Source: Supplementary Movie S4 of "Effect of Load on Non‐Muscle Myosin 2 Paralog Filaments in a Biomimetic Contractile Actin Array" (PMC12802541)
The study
The authors work with purified proteins, without cells. Formin bound to parallel micropatterned lines, 100 µm apart on a passivated coverslip, grows actin filaments outward, with barbed ends held at the lines and pointed ends extending into the gaps, where filaments from neighbouring lines overlap with opposite polarity. Myosin motors are then added and the array is filmed by TIRF microscopy to study motor behaviour under load.

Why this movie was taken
It is a comparison for the movies with non-muscle myosin 2, which forms bipolar filaments of about 30 molecules. Here the motor is myosin 5a, a two-headed motor. Actin is magenta (shown as purple in the paper) and myosin 5a is cyan; the cyan label is not specified. Single panel; the horizontal band across the middle is probably one patterned line. The printed clock runs from 00:00:00 to 00:01:02 (read as h:min:s), 313 frames, so about 0.2 s apart. Scale bar 10 µm.

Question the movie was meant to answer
How does myosin 5a behave on this actin array, and what, if anything, happens to the actin over the same time?

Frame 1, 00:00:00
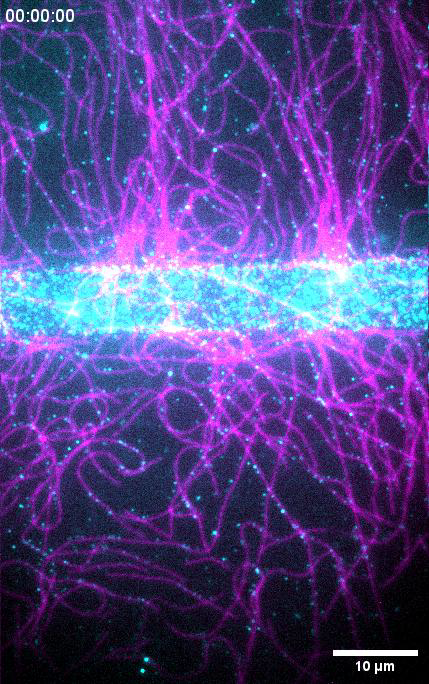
Formin holds the fast-growing barbed ends of the actin filaments at the patterned line, so the filaments project into the gaps on both sides with their pointed ends outward. That gives the array a built-in polarity. Myosin 5a is known from other work to walk hand over hand toward barbed ends in roughly 36 nm steps, so motors that land in the gaps should travel inward to the line. A single two-headed molecule normally keeps both heads on one filament. Unlike a bipolar non-muscle myosin 2 filament, it has no second set of heads to pull on a neighbour, so the test is whether it moves as cargo-free traffic and leaves the actin undisturbed.

At the start, myosin 5a is already bound, dotted along single filaments and bundles, with some spots on bare surface that are probably adsorbed. It is densest on the line, where motors may have collected at barbed ends, but direct sticking to the pattern would look the same in one frame. The actin is dense near the line, gathered into bundles in places, and many filaments curve or loop. Such slack argues against strong tension across the network, although some bundles are fairly straight. Direction and speed cannot be read yet.

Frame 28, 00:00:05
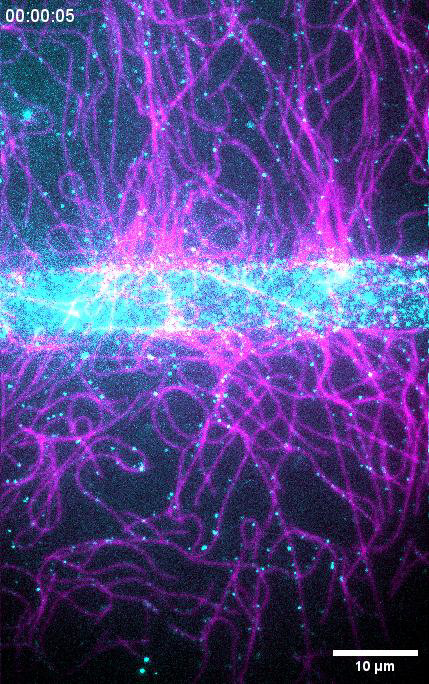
Myosin 5a walks along the actin, mostly toward the line, while the filaments bend locally without being drawn together. Spots that can be followed for more than a second travel smoothly at about 1 µm/s, some for 4-5 µm, and inward runs outnumber outward ones by nearly three to one (28 against 10, with 9 sideways). That is the polarity expected of a barbed-end-directed motor on an array whose barbed ends sit at the line. The outward minority probably walks on filaments that have looped back or come from the neighbouring line. Two spots far from the line stay put, supporting adsorption to the glass.

The actin is not still: loops deform, a nearly straight diagonal filament acquires a bend, and the hooked filament loses its visible free tail while one myosin spot holds its place at the bend. Thermal motion of loosely held filaments probably explains much of this. Motors stuck to the surface could also push filaments pointed end first, and a tail could simply leave the TIRF field. The main bundles and open spaces persist, so there is no network-wide contraction yet.

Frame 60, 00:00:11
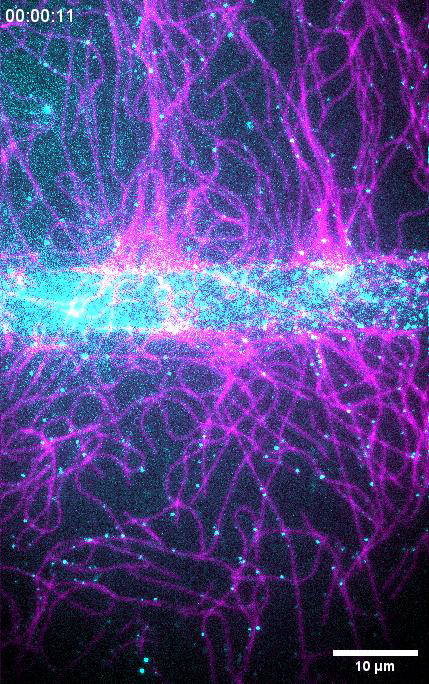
Myosin 5a continues to walk and exchange on the actin while individual filaments rearrange, but the array still does not contract. Runs keep their pace of about 1.1 µm/s, with nearly as many outward as inward in these 6 s, which probably reflects how many filaments loop back or overlap from the neighbouring line. The large, bright punctum above the line, probably several motors together, behaves differently: it wanders up and back with the slack loop beside it, for a net 2.4 µm. It therefore seems to be carried by moving actin and not to be stepping steadily. Another motor spot stays where a straight filament ends or bends sharply below the line, probably stuck to the glass and holding it there.

The hooked filament curls nearly closed with several motors around it by about 8 s, then loosens by 11 s. The motor at its bend stays put all the while, so release from that contact is not what opened it; thermal unbending or the passing motors could be. Above the line, some splayed filaments draw sideways into a tighter bundle. Since their attachments at the line do not shift, this looks like local zippering, perhaps from crowding, and not network-wide pulling.

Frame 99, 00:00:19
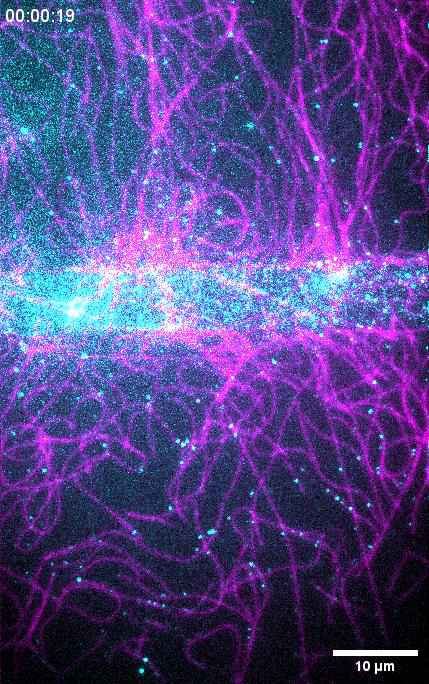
Myosin 5a now runs strongly inward, and the actin it travels on keeps changing shape without being gathered in. Of the runs that can be followed in these 8 s, 33 head toward the line, 6 away and 13 sideways, at about 1 µm/s, as expected for many independent barbed-end-directed walkers. Below the line, several motors sit in a row along one slender filament near its free end, sharing a track. The large punctum above the line moves 3.7 µm at less than half the walkers' speed, but it ends within about 1 µm of a place it occupied at 2 s. It is probably carried to and fro by slack actin.

Filaments below the line have drawn into a thicker bundle at the junction, whereas the right-hand bundle above it has loosened near its base. Such opposite changes suggest local zippering and unzipping, not sustained pulling. Farther out, a filament bends into a rounder loop, so it is still slack. The motor at the bend of the straight filament below the line and the one on the hooked filament both hold their positions, which supports attachment to the glass.

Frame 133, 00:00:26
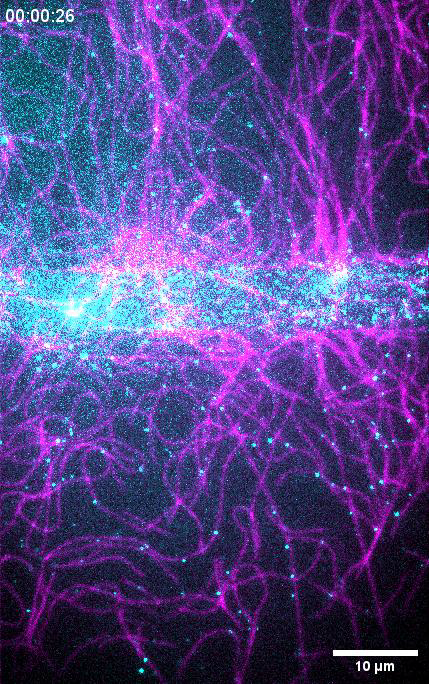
Myosin 5a continues as transient traffic on actin, and some stationary motors now look like temporary pins. One spot at the tip of a hairpin-shaped filament below the line holds its position for the whole 7 s, and by the end the hairpin has largely faded from around it. Outliving the filament's visible contact suggests that this motor is attached to the glass. Another spot stays equally still where a filament bends sharply. Surface-held motors could push or snag actin that freely walking ones would leave alone.

Nearby, the fairly straight diagonal run gives way to a bowed arc within about 4 s, and a short actin tail beside it shortens and then disappears by about 25 s. Release from a pin, gliding, or movement out of the TIRF field could each explain this. The bundle at the junction below the line, thicker at 19 s, is looser again, supporting reversible zippering. Slack returns while the gaps stay open, so there is still no sustained contraction.

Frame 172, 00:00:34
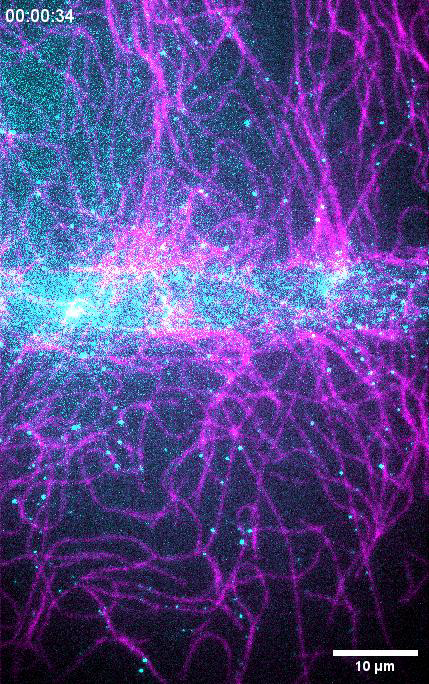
Myosin 5a keeps walking toward the line while a few motors apparently fixed to the glass serve as contact points for fluctuating actin. What seems to be the same motor described at the hairpin tip hardly moves for these 8 s. Actin reaches it again by 29-30 s, so the earlier fading was more likely filaments leaving the TIRF field than severing. Most other spots that can be followed run inward (26, against 8 outward and 10 sideways), at about 1 µm/s.

Farther out, a narrow inverted U about 2 µm across keeps nearly the same curvature it had at 26 s, and motors pass between its arms by 33-34 s. A straight filament lying against its open side makes it look closed. Bending actin that tightly should cost tens of kT, but no motor is needed to explain it: in the study's motor-free growth movie, crowded filaments curl into loops a few micrometres across while they elongate. The neighbouring arched filaments sag and regroup sideways, and the bundle below the line bows near its base. The line-side attachments and open gaps persist, so local bending still produces no coordinated contraction.

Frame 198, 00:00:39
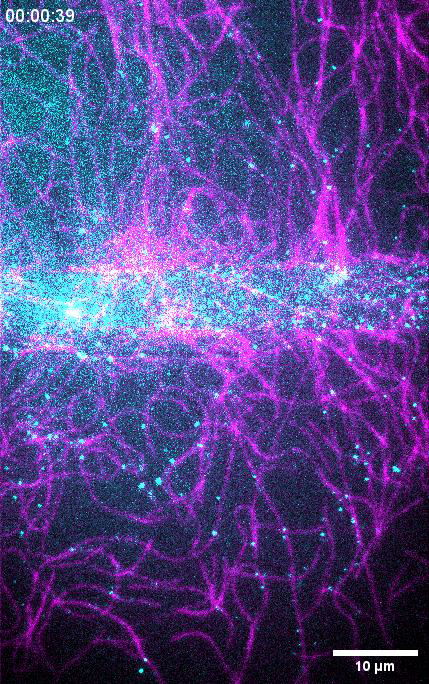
Myosin 5a continues as traffic toward the line while the loose outer actin loses its orderly arrangement and still is not gathered in. Several motors now dot the long, nearly straight filament below the line, where few were seen at 34 s, and others line a transverse bundle nearer the line. Across the array, runs at about 1.1 µm/s go inward about twice as often as outward, so independent walkers share tracks that mostly, but not all, have their barbed ends at this line.

The arched filaments farther out, smooth and roughly parallel at 34 s, become kinked from about 36 s and by 39 s look like shorter pieces crossing at sharp angles. Photodamage or motor-driven bending could have severed some, but crossing filaments and segments leaving the TIRF field would look similar. The junction beside them thins into radiating strands without moving toward the line, which argues against sustained pulling. An inverted U beyond the arches opens into a hook, whereas the narrow 2 µm one nearer the line keeps its shape as motors pass by.

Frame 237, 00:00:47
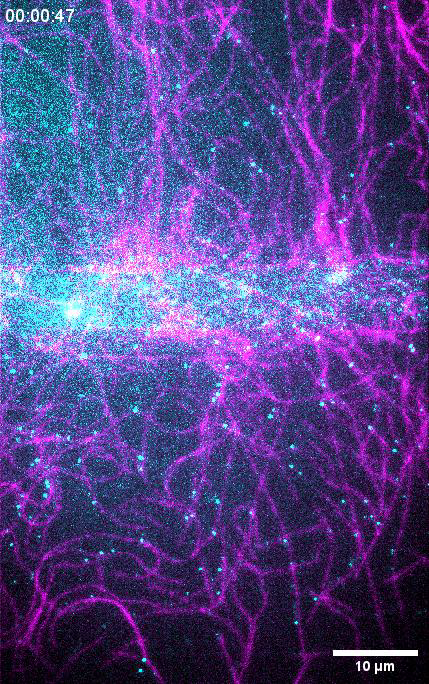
Myosin 5a continues to land on, walk along and leave the tracks, and the outer actin recovers its smooth curves, which fits flexible, transiently touching filaments better than a damaged network. The arched filaments that looked broken into angled pieces at 39 s run as long, continuous arcs by 43-44 s and remain so at 47 s. My suggestion of severing there now looks unlikely; crossing filaments and segments dipping out of the TIRF field explain it better. Farthest out, strands settle into a dome-shaped arch that becomes the brightest bundle there, its outer leg passing the two motionless motors. Its actin outshines neighbouring filaments by 47 s, which points to strands joining side by side, or to actin settling into the TIRF field.

Farther to the left, several motors gather from about 43 s around an actin loop that looks like a ring roughly 4 µm across at 47 s. Individual motors cross it in 1-3 µm runs in various directions, as walkers on overlapping filaments would. The ring does not visibly tighten, and the gaps stay open, so even locally crowded myosin 5a produces no clear contraction.

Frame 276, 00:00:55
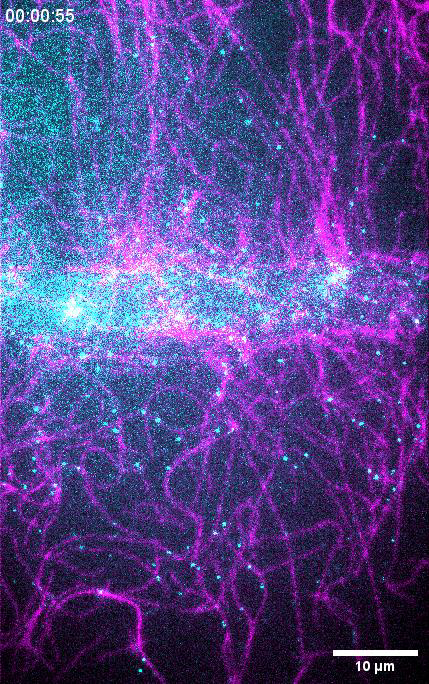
Myosin 5a leaves the actin loop without having cinched it, as expected for motors that bind briefly and do not crosslink. The motors crowding the ring at 47-48 s thin to a few by 51 s, yet a loop, somewhat narrower, remains through about 53 s before becoming an irregular tangle by 55 s. The ring's shape therefore did not depend on that crowd. The narrowing is slight and could be strands shifting or leaving the TIRF field.

Farther out, the thick arch flattens at 51 s, rounds again by 52-53 s, then gains a sharp shoulder at 55 s. Two motors beside its outer leg stay put throughout, so they are probably stuck to the glass and may pin the leg while the rest fluctuates or is pushed by other surface-held motors. Nearer the line, filaments align into an S-shaped bundle at 51 s and again at 55 s. Such waviness means slack, and with the gaps still open there is no net contraction.

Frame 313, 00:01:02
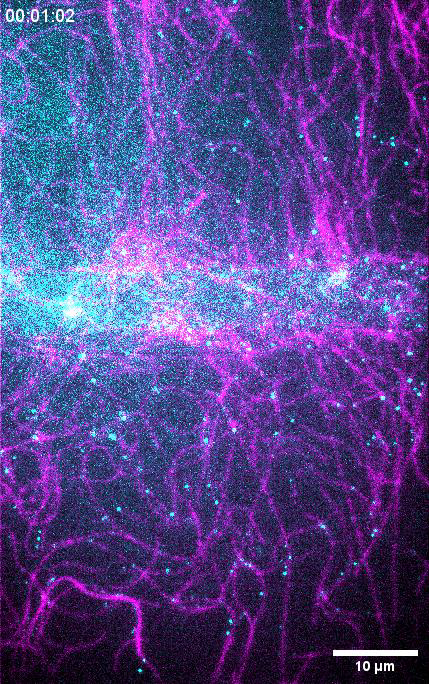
Myosin 5a ends the movie as it began, as mobile traffic on slack actin that it does not pull together. Runs still go mainly toward the line (24 inward, 7 outward, 8 sideways), at about 1.1 µm/s. In these last 7 s the thick outer arch slowly changes from a broad dome to a peak near its inner leg with a sagging top, while its outer shoulder and leg barely move. The two motors beside that leg also stay put, which supports local pinning, although other contacts with the glass could hold it too. Sagging between fixed points is the opposite of what sustained tension would produce.

Nearer the line, a ring-like loop about 5 µm across keeps its size, with its faint lower edge coming and going, and does not tighten as motors pass. The S-shaped bundle returns around 60 s, then disperses into faint strands by 62 s. Over the minute, the line-side attachments and gaps persist without net contraction, although motors walk inward throughout. That fits a two-headed motor lacking a bipolar filament's many opposed heads: it moves itself along actin without drawing filaments together.

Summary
Formin at the patterned line holds actin barbed ends, so filaments project outward with a polarity that should send myosin 5a, a barbed-end-directed walker in other work, back to the line. The movie shows this. Motors land on actin, walk smoothly at about 1 µm/s for up to several micrometres and leave, and about 60% of runs head toward the line. The actin fluctuates rather than contracts. By 11 s some filaments above the line have zippered together, but bundles on both sides later loosen and re-form. Farther out, filaments look kinked at 39 s but run as smooth arcs again by 43-47 s. Motors gather around a loop at 43-48 s, then thin without cinching it. A thick outer arch, smoothly domed at 47 s, is peaked and sagging at 62 s. The main attachments at the line and the open gaps persist for the whole minute. Independent walkers on slack, transiently touching filaments probably explain this; thermal bending and a few surface-held motors may drive the shape changes.

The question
The movie answers this for direction and for the lack of contraction. Of 429 clean runs lasting at least 1.4 s, 253 go toward the line, 95 away and 81 sideways, at a median of 1.07 µm/s. Looped filaments and ones from the neighbouring line probably account for much of the outward traffic. Purified double-headed myosin 5a elsewhere walked at 0.42 µm/s with mean runs of 1.2 µm (PMC3777900); the reason for the faster pace here is not shown. The actin bends, loops and rebundles, but the gaps and bases persist from 0 to 62 s, and a loop crowded with motors at 47-48 s does not tighten. In the study's movie with non-muscle myosin 2A, by contrast, actin is cleared from the gap and gathered at the lines. This fits a motor without a bipolar filament's many opposed heads. The movie cannot by itself show that lack of bipolarity is the cause, since motor amount and load were not varied here. True run lengths stay uncertain, because crowding and bleaching cut tracks short.

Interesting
1. Two motors in the outer gap hold still from 0 to 62 s. Little actin touches them at first; by about 20 s a filament runs through one of them, and it becomes the leg of the thick arch. Two more stay put at filament bends nearer the line for the whole movie. Surface-held motors may capture and pin passing actin. I am fairly sure they are immobile, less sure they capture it. Better surface blocking, or rigor motors added sparsely, would test this.

2. Myosin 5a signal on the line falls between 0 and 62 s, although walking keeps delivering motors; two compact patches persist. The stuck motors dim too, which favours photobleaching, but detachment could add to it. Background noise grows in both channels, as if the display gain had been raised over time, so brightness over time is only a rough guide. Lower illumination, or photobleaching one segment and measuring recovery, would separate the causes.

3. Actin bundles zip and unzip, and the arch leg, dimmer than neighbouring filaments at 12 s, is nearly twice as bright as they are by 62 s. The authors attribute bundling during growth to 0.6% methylcellulose, and actin bundles above about 0.2% in other work (PMC2443286). If it is still present here it could explain the zippering without motors; motor-driven alignment is less likely. I am moderately sure the bundling is real, despite entry into the TIRF field. Filming without motors, then varying methylcellulose, would test both.

